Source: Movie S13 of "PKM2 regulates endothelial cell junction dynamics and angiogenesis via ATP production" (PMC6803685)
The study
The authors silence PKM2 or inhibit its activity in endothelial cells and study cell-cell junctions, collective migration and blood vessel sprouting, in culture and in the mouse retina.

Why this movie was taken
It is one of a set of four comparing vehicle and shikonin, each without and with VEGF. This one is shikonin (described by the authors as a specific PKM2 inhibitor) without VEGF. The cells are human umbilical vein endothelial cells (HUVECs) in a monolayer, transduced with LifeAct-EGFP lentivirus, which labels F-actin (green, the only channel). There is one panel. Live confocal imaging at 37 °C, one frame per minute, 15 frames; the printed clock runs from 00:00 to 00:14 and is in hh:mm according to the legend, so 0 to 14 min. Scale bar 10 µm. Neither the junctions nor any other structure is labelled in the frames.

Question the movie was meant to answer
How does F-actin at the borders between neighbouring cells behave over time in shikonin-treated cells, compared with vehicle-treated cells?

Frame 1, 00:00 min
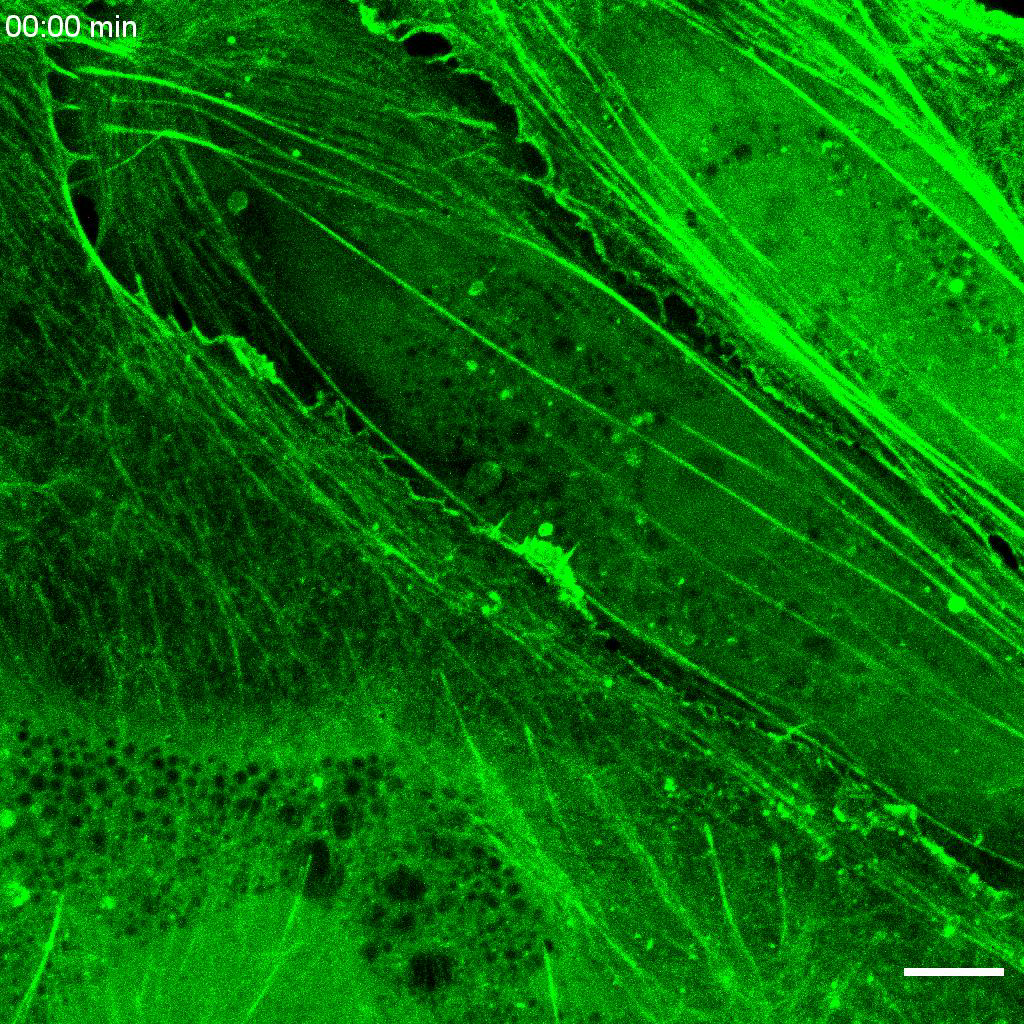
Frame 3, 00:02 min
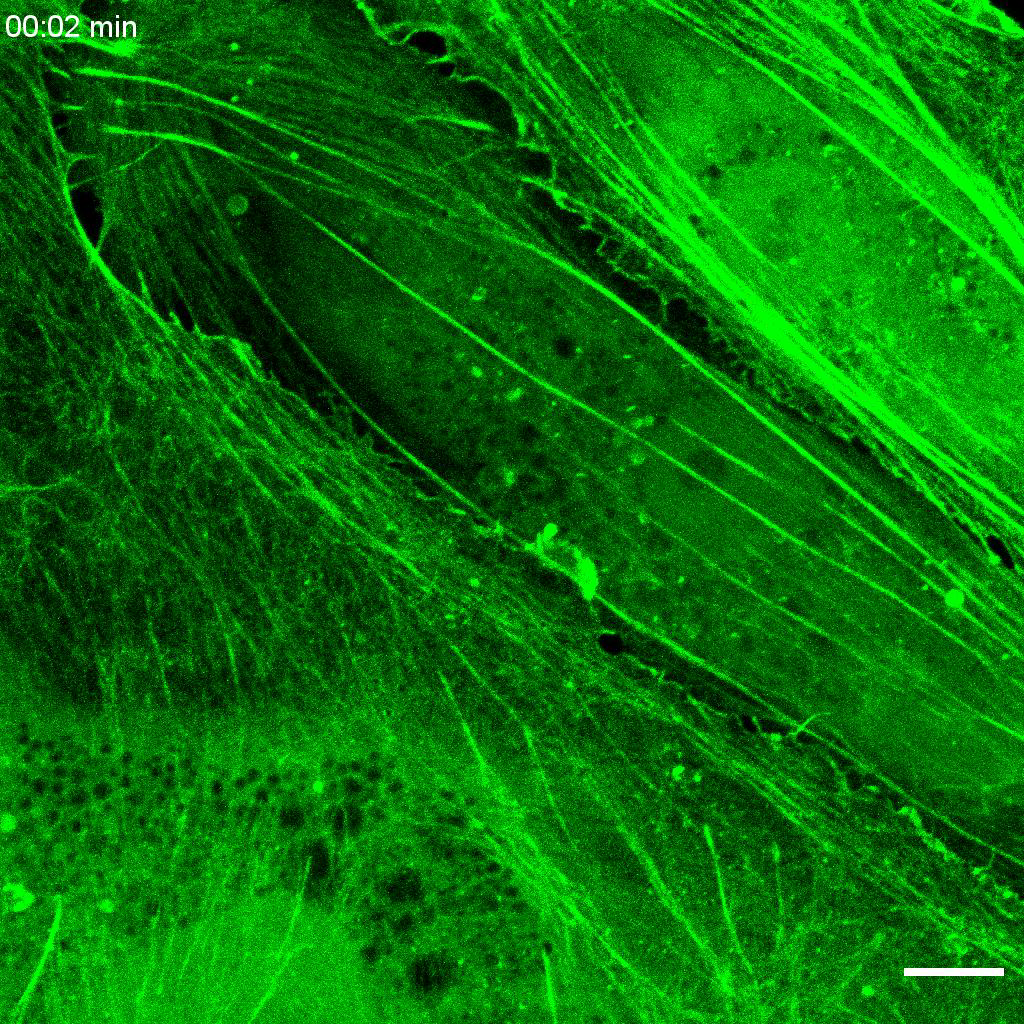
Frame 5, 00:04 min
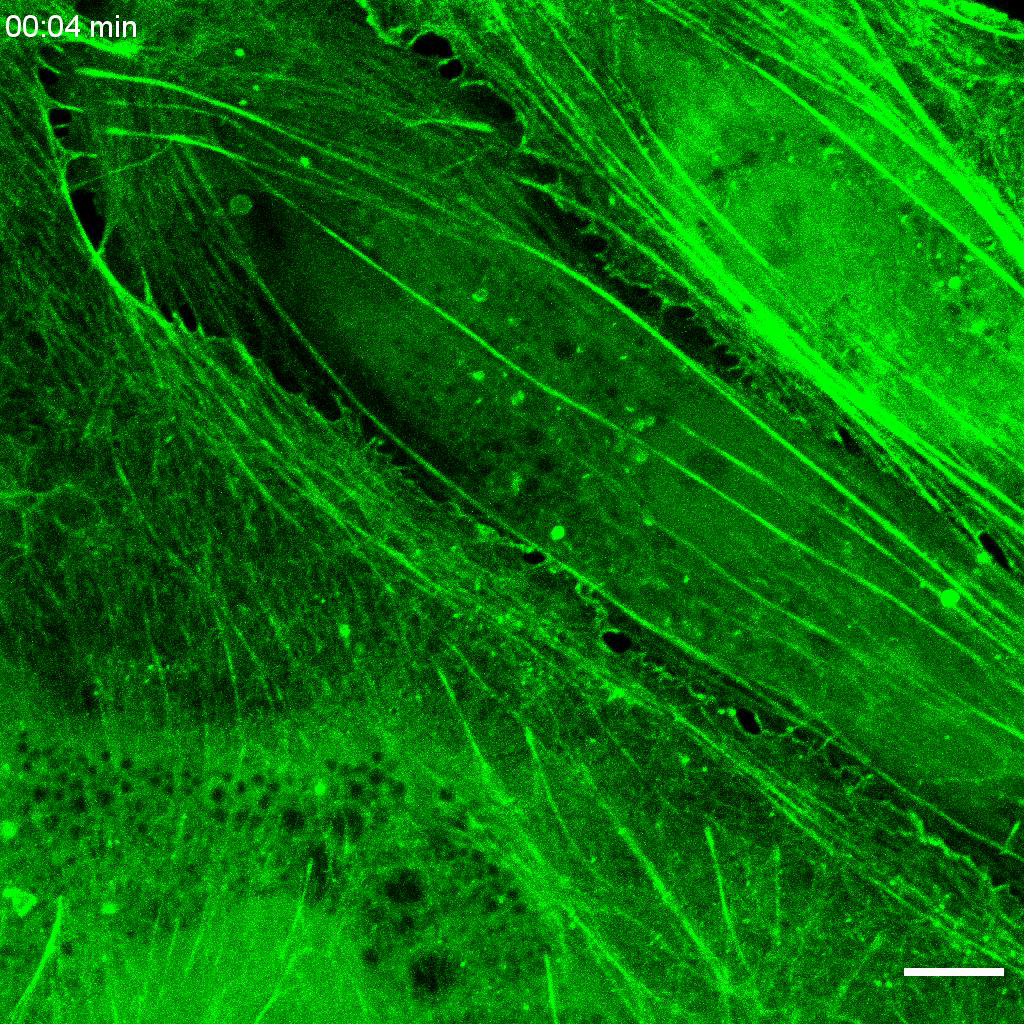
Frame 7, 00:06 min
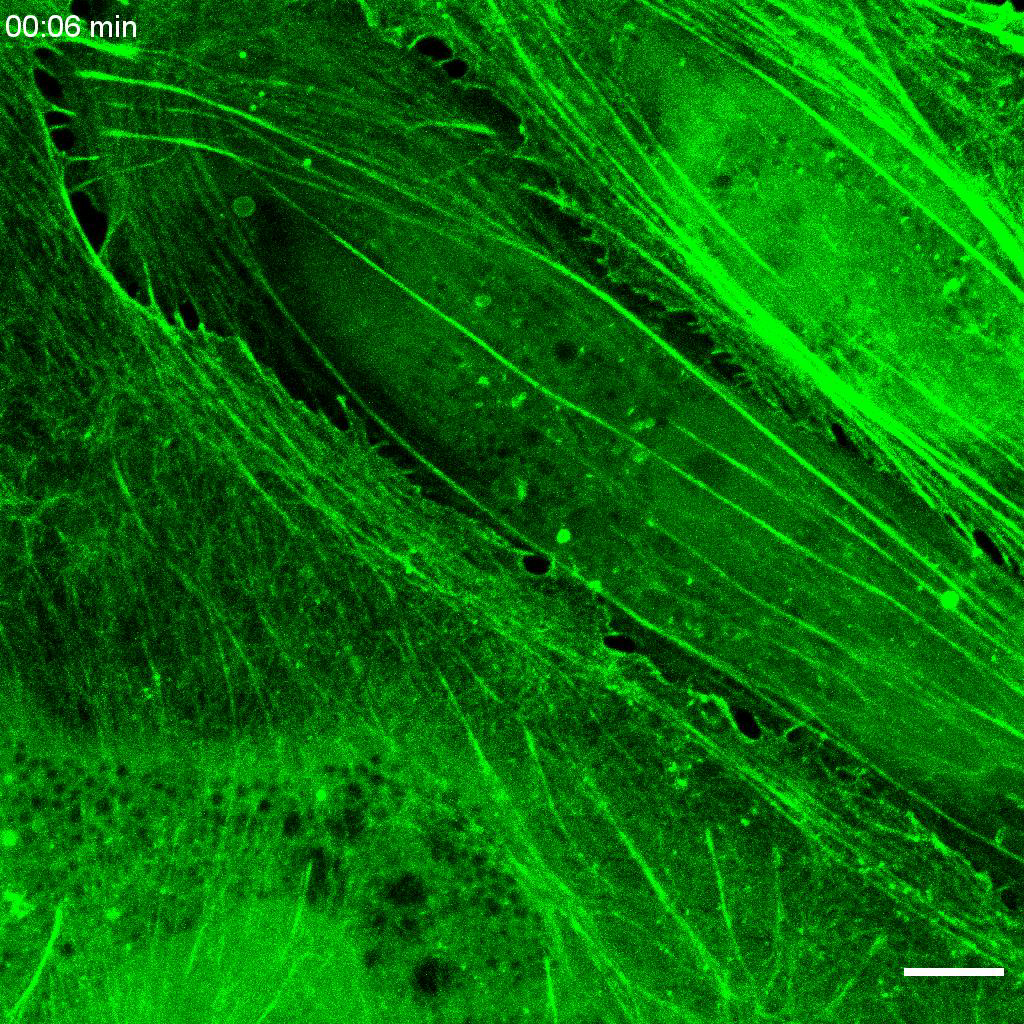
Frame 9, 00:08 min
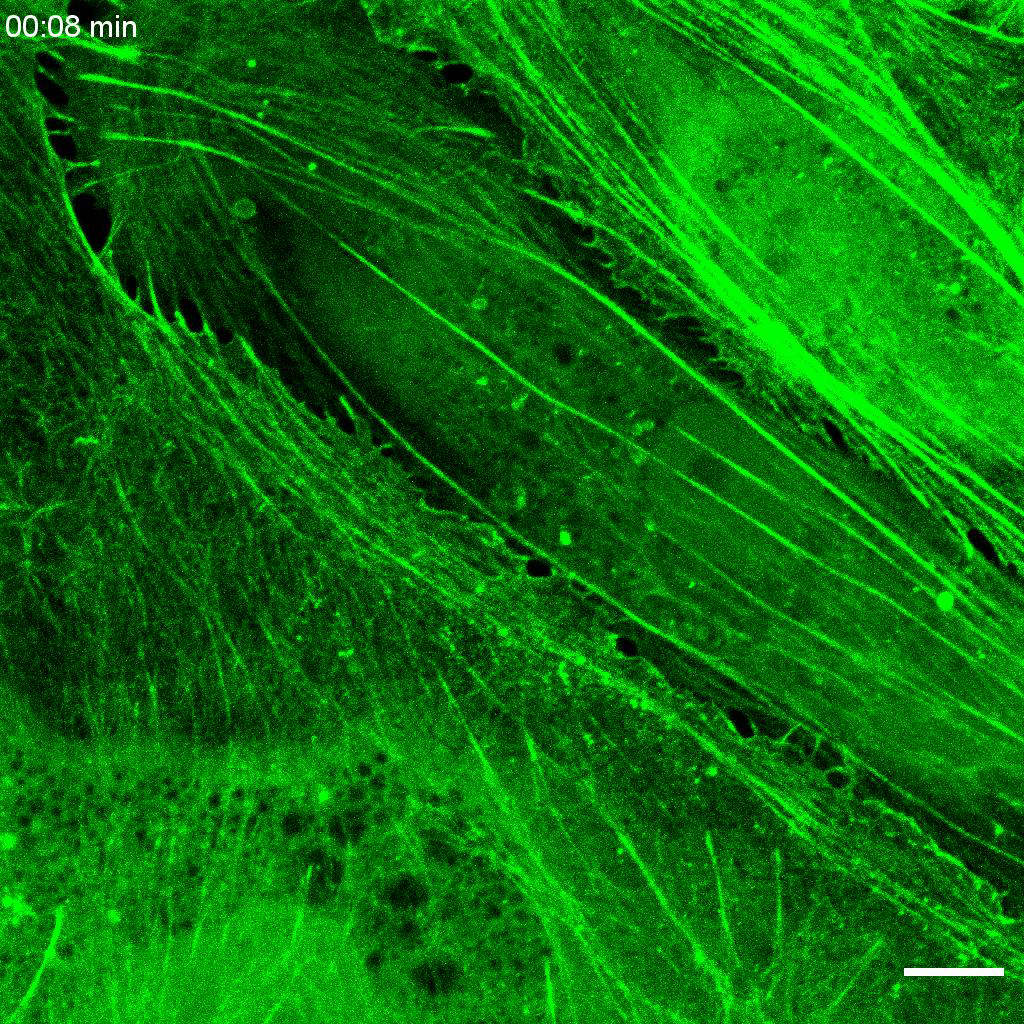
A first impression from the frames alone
Material converges toward the cell middle past nearly stationary stress fibres. Seen: the body near the first ruffle moves about 3–4 µm away from the tip and becomes oval. The body near the far end moves a smaller distance toward the tip, so the two approach each other. A dark round inclusion and the stress-fibre ends in the same cell shift much less. The upper-border gaps move in the direction expected for the far half of the cell. Inference: a thin contractile cortex flows over a stable fibre scaffold, and this flow may strip actin and membrane from the contacts. The flow would connect the widening at the tip with the drifting gaps.

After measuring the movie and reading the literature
Actin bodies converge past anchored stress fibres
In one blood-vessel lining cell, two bright bodies near opposite ends creep toward each other at about half a micrometre per minute combined, while the ends of two thick actin cables at the cell's tip barely move; why is untested.

What cannot be tested comes first: there is no z-stack, myosin marker or inhibitor, so the layer, the force and any drug effect stay open. What is seen concerns one cell.

In Movie S13 two of two named bodies move toward each other. The near one goes 3.8 µm away from the tip and turns oval; the far one goes 3.0 µm toward it. Their separation, immune to drift, falls from 41.7 to 35.1 µm in 14 min.

Other material takes part. All 15 tracked spots in the tip part move away from the tip, the middle is mixed (10 of 14), and 3 of 3 far spots move back, one hardly. The axial gradient is -0.050 over 53 strict tracks, with an interval below zero and the same sign in both halves of the movie; a static control gives zero and an imposed 5% contraction is recovered.

The first reader's two still landmarks prove little, since they lie near the convergence centre. The useful comparison is at the tip: two fibre ends shift by 0.5 µm or less, one of them measured only from frame 3, while material beside them moves about 2-3.5 µm.

Several measurements go against a wider claim. S14 is the same cell shortly afterwards: the bodies keep converging, 33.7 to 29.0 µm by frame 11, before a ruffle covers one, but the strict spot field has no gradient. The gaps, which followed the expected sign in S13 (12 of 13, one still), mostly went the other way in the near half in S14 (10 of 16). The large vehicle cell shows the opposite gradient in S11 and none under strict filtering in S12. Neighbouring cells are mixed in both conditions. Neither a general pattern nor a shikonin effect can be claimed.

I favour, at about 55%, slow actomyosin contraction or flow of soft cytoplasm and cortex past anchored fibres. Tip retraction and individual vesicle transport remain open. Flow stripping actin from contacts is not shown.

Fig. 7, the text passages and movie legends report junction counts, not this motion. The nearest paper opened finds slower stress-fibre actin and more mobile cortical actin in HUVEC; centripetal flow with almost static ventral fibre ends is known in U2OS cells. What remains new is small: opposed long-axis convergence in a single confluent endothelial cell.

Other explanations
1) Retraction of the tip and margin with passive shortening of the soft cell body while fibres stay pinned (25%). For: tip gaps enlarge, one 468->1365 px area. Against: the far body moves the other way. One optical plane cannot separate this from a thin flowing layer.
2) Vesicles (endosomes or macropinosomes) moved individually (15%). For: ring-shaped bodies, near body touching a ruffle, convergence in S14 clear for the two bodies but not for the strict spot field. Against: slow, persistent speed, and texture moves too. No nocodazole test.
3) Drift, focus or scaling artefact (3%). Against: pair separation is immune to drift; fibre ends do not follow; static control reads zero.
4) Shikonin effect (2%, not testable). For: not seen in the vehicle cell. Against: one field each, different shape and view.

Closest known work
Nearest: PMC9376101 (passages read): tracked F-actin in fibroblasts and HUVECs; cortex and stress fibres differ in velocity, many stress-fibre puncta look stationary. Same: slow fibres beside more mobile actin in HUVEC. Differs: basal TIRF, 2 min, single filaments. Left as new: only opposed, long-axis convergence of bodies in one confluent cell.
PMC4714978 (passages read): centripetal arc flow; ventral fibre elongation about 0.02 versus 0.25 µm/min for dorsal fibres, U2OS.
PMC7877910 (passages read): myosin pulses make stress fibres from ventral cortex, mainly under the nucleus.
PMC11378911 (passages read): HUVEC edge retractions, about 6 µm/min.
PMC12642665 (passages read): model of retrograde flow at adhesions.
PMC7815704 (opened): JAIL review, only references returned.

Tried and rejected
Dark inclusion and mid-cell fibre start as scaffold references: they lie near the stagnation point. The fitted zero-point of the affine model (800,615) lies farther along than those still structures, so the centre is only roughly placed. Fibre kymograph thresholds for A and mid-fibre: unreliable. Fibre-start track in S14: slid along the fibre. Track meant for fibre end B: used as texture only. Gap coupling: fits S13, fails in S14. Other cells: upper-right S13 cell rho -0.68 (n=14), lower-left S13 cell +0.60 (n=87), lower-right vehicle cell S11 -0.14 (n=76, p=0.22) and S12 -0.42 (n=19, p=0.07; divergence -0.119, p=0.002): mixed, so convergence is neither general nor confined to shikonin.

